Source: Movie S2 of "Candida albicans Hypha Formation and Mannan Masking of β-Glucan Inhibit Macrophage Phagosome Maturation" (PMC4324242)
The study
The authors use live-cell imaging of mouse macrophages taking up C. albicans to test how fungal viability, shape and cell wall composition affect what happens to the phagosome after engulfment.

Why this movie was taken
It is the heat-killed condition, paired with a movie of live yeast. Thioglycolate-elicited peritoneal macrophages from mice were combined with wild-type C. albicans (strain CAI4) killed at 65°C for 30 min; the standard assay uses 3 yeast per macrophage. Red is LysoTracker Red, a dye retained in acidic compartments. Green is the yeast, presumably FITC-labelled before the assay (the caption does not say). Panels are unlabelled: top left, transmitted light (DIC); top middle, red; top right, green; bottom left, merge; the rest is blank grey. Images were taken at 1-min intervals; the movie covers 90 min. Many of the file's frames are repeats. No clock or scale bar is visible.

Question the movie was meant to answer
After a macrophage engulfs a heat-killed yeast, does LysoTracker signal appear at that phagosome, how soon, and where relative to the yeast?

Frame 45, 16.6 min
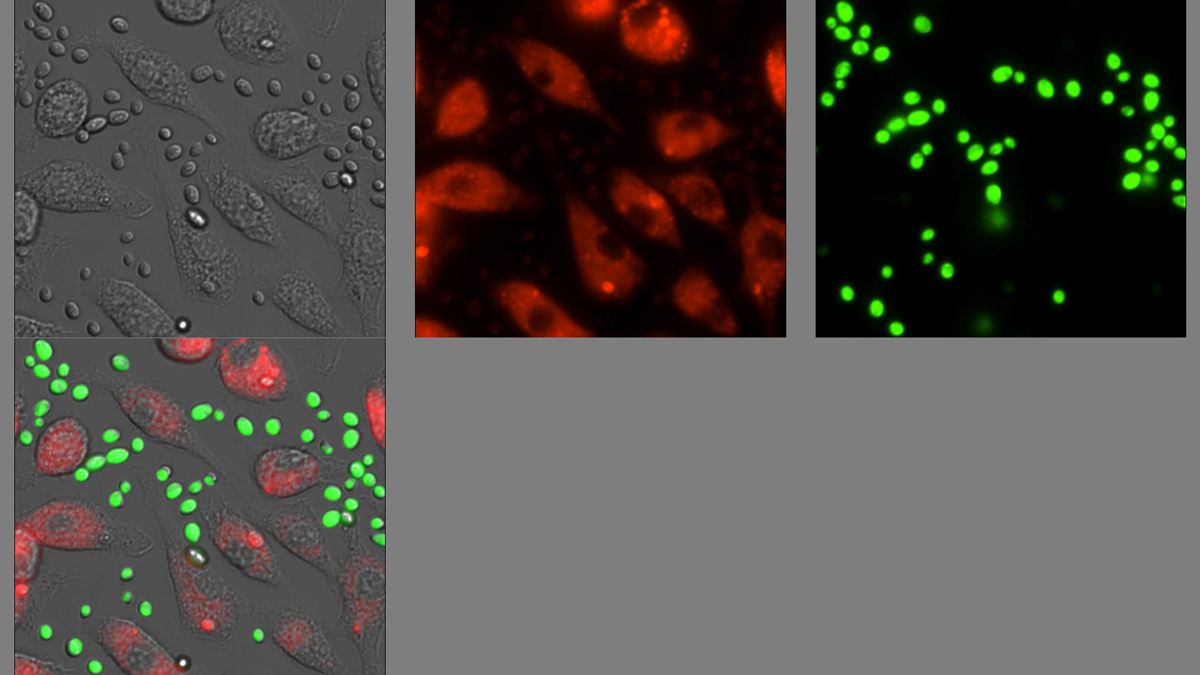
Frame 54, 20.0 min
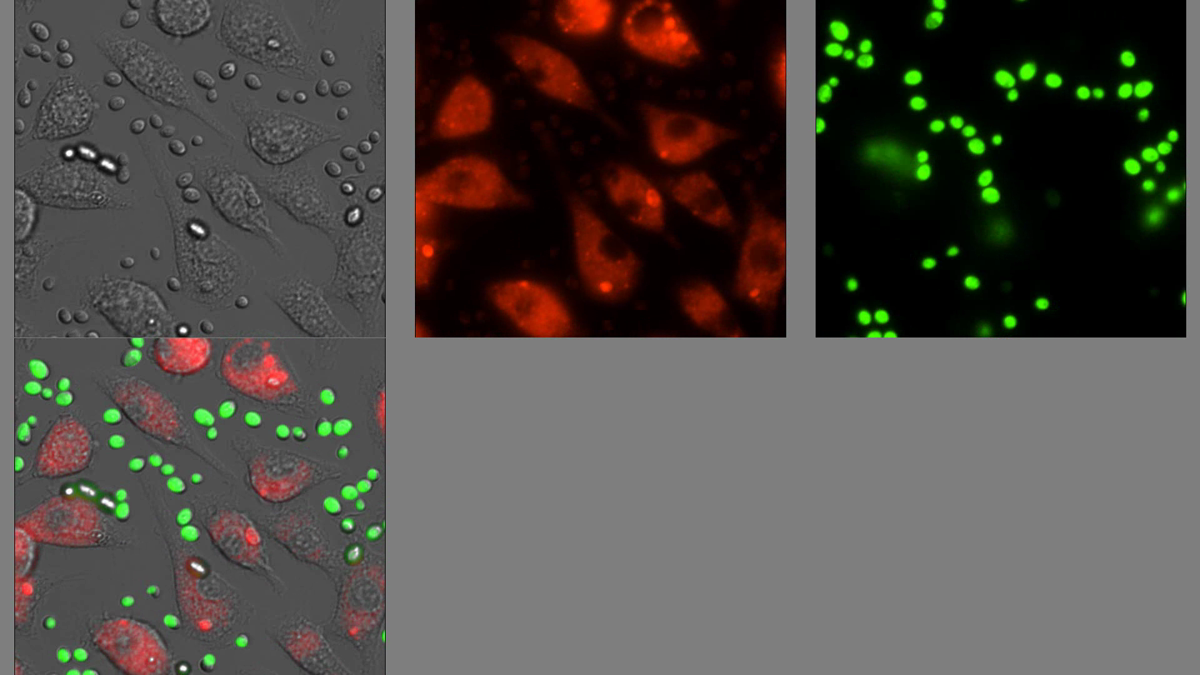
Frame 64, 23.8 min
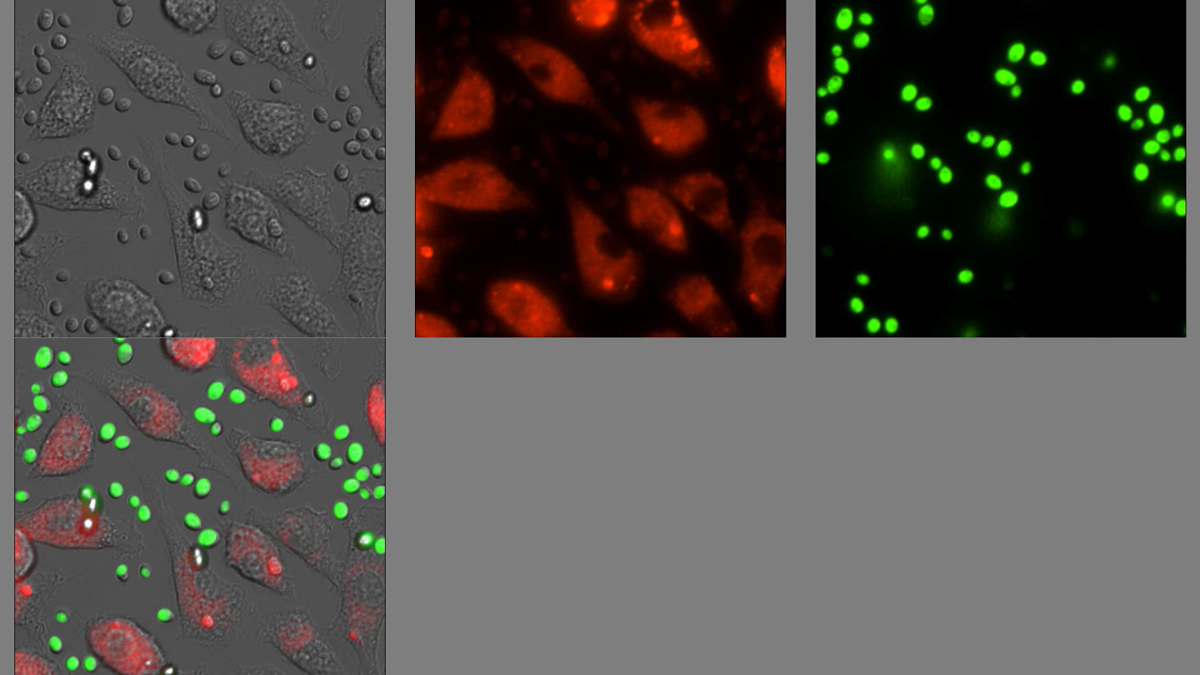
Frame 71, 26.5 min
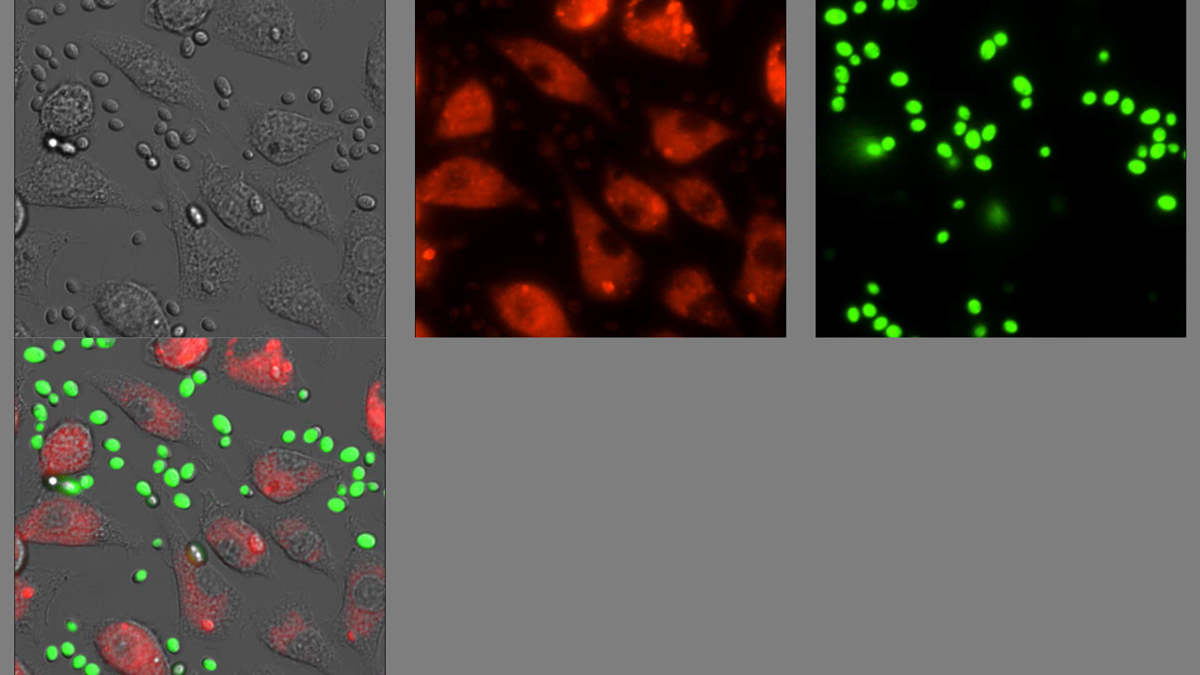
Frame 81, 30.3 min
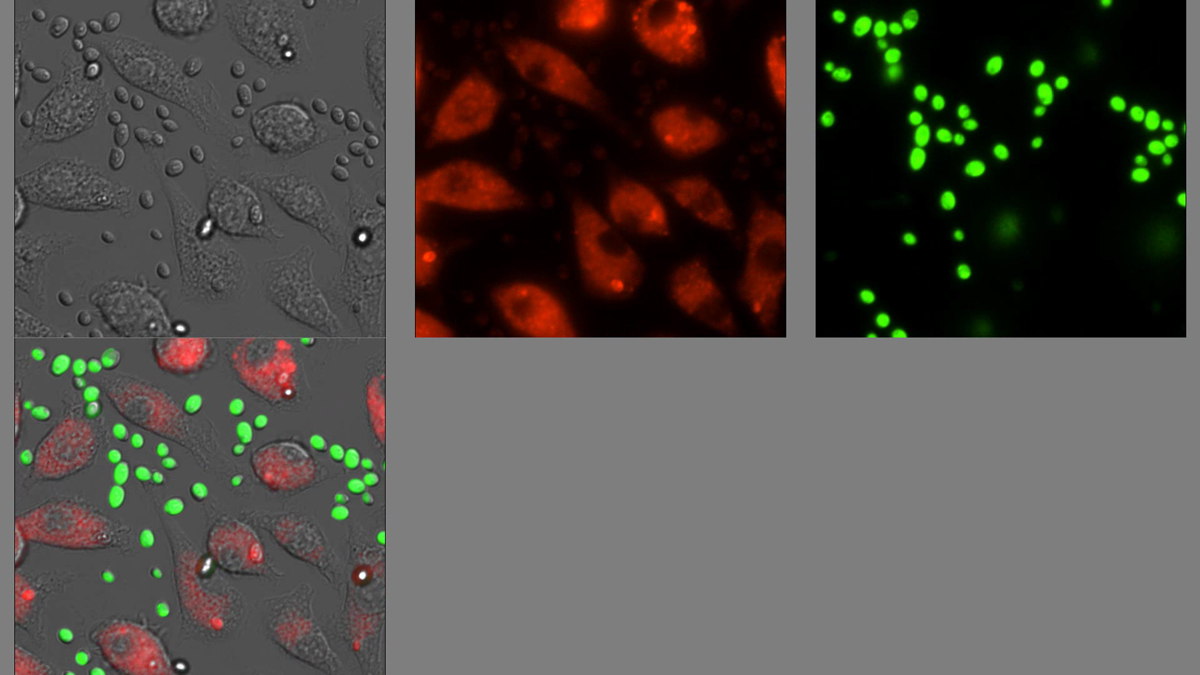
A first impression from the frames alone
Yeast captured many minutes apart are internalised together, suggesting a cell-wide trigger. Seen: one yeast becomes high and blurred at about 15-16 min and a second joins it above this cell by about 33.7-37.4 min. Both are diffuse at 43.9 min and both are sharp within the cell by 46.1 min, then dim together by 48.8 min. The unstable front pair in the same cell becomes lastingly acidic at about 43.9 min, within roughly two minutes. Inference: if each yeast had its own clock from first contact, waits of about 29 and about 10 min should not end together. A cell-level change such as reduced cortical tension, local receptor activation or added membrane supply could release all stalled targets at once. The two yeast may simply have stuck together and entered as one cargo, but that does not explain the front pair.

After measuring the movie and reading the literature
Two neighbouring yeast swallowed together, not a cell-wide switch
In one macrophage, two dead yeast caught about 17 minutes apart were brought next to each other on top of the cell and then taken in at the same time, which can be explained by one local event and does not need a signal across the whole cell.

This account rests on one pair of yeast in one macrophage. Whether they entered through one cup cannot be tested in a flat movie, and no signal inside the macrophage was recorded. So the cause of entry is untested.

The first reader saw two yeast, caught at different times on the upper surface, go in together, and proposed a release across the whole cell. The joint entry is real. The first yeast rises out of focus at about 15-17 min and the second is held at the tail tip by 32-33 min. Both leave the high plane between 44.4 and 45.2 min while other high-riding yeast do not change. Their green then falls in parallel and red rises at both, as expected for stained yeast in an acidic compartment.

But they were no longer separate targets. The second moved to the first by 38 min and stayed about a yeast length away for seven minutes. They were not rigidly stuck, and contact before entry is not proven. A shared local event is enough. All four adjacent groups measured here acidify in step, including a chain of three that the paper prints as Fig 1B, though groups were chosen because they were visible.

Two cases count against a simple rule that neighbours enter together. Two yeast entered from a cluster of about eight while the rest stayed out, and one yeast with a close neighbour entered alone.

The front pair does not support a cell-wide release. Measured separately, its two yeast flicker in step, acidic at 31.6-32.8 min, then lost and regained until 42.6-43.7 min. Its first acidity precedes the other entry by about 13 min. Yeast in two other macrophages acidify at 38-41 min, so timing is no tighter within this cell than between cells. In the live-yeast movie, three of three multi-yeast macrophages look sequential by eye; one of them is ambiguous because an older yeast gains acid signal near a second arrival.

The nearest published result is that coupled beads are engulfed together. Separated beads on a macrophage are taken one at a time, minutes apart, under control of cell polarity. This cell did shift towards its front pair beforehand, which may contribute.

What remains is a single example of two yeast, caught separately, becoming neighbours before joint entry. A local trigger from the second arrival is possible but rests on that one pair.

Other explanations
1. Cell-wide trigger, about 5%. For: two sites in 1 cell settle within 1.5-2.6 min. Against: the front pair's acidity began 13 min earlier and was lost as late as frame 112; other cells acidify at equally close spacing; S1 cells look sequential, 3 of 3 by eye. Only 1 cell in S2 offered a clear two-site test, so a cluster test could not be run.

2. Local trigger from arrival of the second yeast, about 15%, a sub-case of the best explanation. For: entry follows about 7 min after they become neighbours, after about 22 min alone. Against: 1 case; the right-edge yeast entered alone after riding high (frames 76-100).

3. Repolarisation of the macrophage, about 10%, may coexist. For: the cell-body centroid moves from y=253 (frame 88) to 218 (frame 119) towards the front pair. Against: nearly over by frame 109, about 4 min before entry.

4. Already inside a high, non-acid compartment before frame 119, about 10%. Against: summed green does not fall before 121, but that only excludes an acidified one.

5. Focus shift or repeated frames, under 3%.

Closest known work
Nearest: PMC11596049 (opened). Coupled beads in mixed clusters are phagocytosed together, and it cites work giving 450 nm as the limit within which two opsonized beads are internalised together. Same: neighbouring targets enter as one event. Differs: IgG-coated and plain beads, controlled placement.

PMC13117700 (opened): beads on one macrophage are engulfed one at a time, mean start difference 3.7 min (SD 2.8), none under 0.25 min, gated by polarity; needles near each other start almost together. Our 1.5-2.6 min between sites is in its ordinary range.

PMC3305454 (opened): C. albicans engulfment after contact, 95% within 15 min in J774.1 cells, about 1.5% of live wild type over 30 min; UV-killed all within 15 min. It has no heat-killed data in the passages read.

PMC13645013 (abstract only): joined bacterium and apoptotic-cell composites can be jointly taken up.

Left as new: one example in which two yeast captured at different times become neighbours on the cell surface before joint entry.

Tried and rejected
Went against my reading: rest of an eight-yeast cluster stayed out, and a yeast with a close neighbour entered alone; grey gaps at frames 112 and 119 and loose step correlation. In S1's upper-middle cell, the older yeast gains a yellow rim at about frames 35-45, near when a second yeast arrives (45-54). By eye this could be read as linked, but the second keeps bright green to about frame 126.

Limits: the display may be non-linear and free yeast are clipped at 255, so the step from about 110 to 74 in summed green across focus is uncertain; the later fall, 69 to 13 in an 18-px aperture, is not affected by clipping (maximum 201). An earlier blob finder jumped to a free yeast at frames 126-133; a check replaces those values. Nucleus tracking failed. The earlier front-pair trace followed one yeast; a check measured both. No formal clustering test was possible.

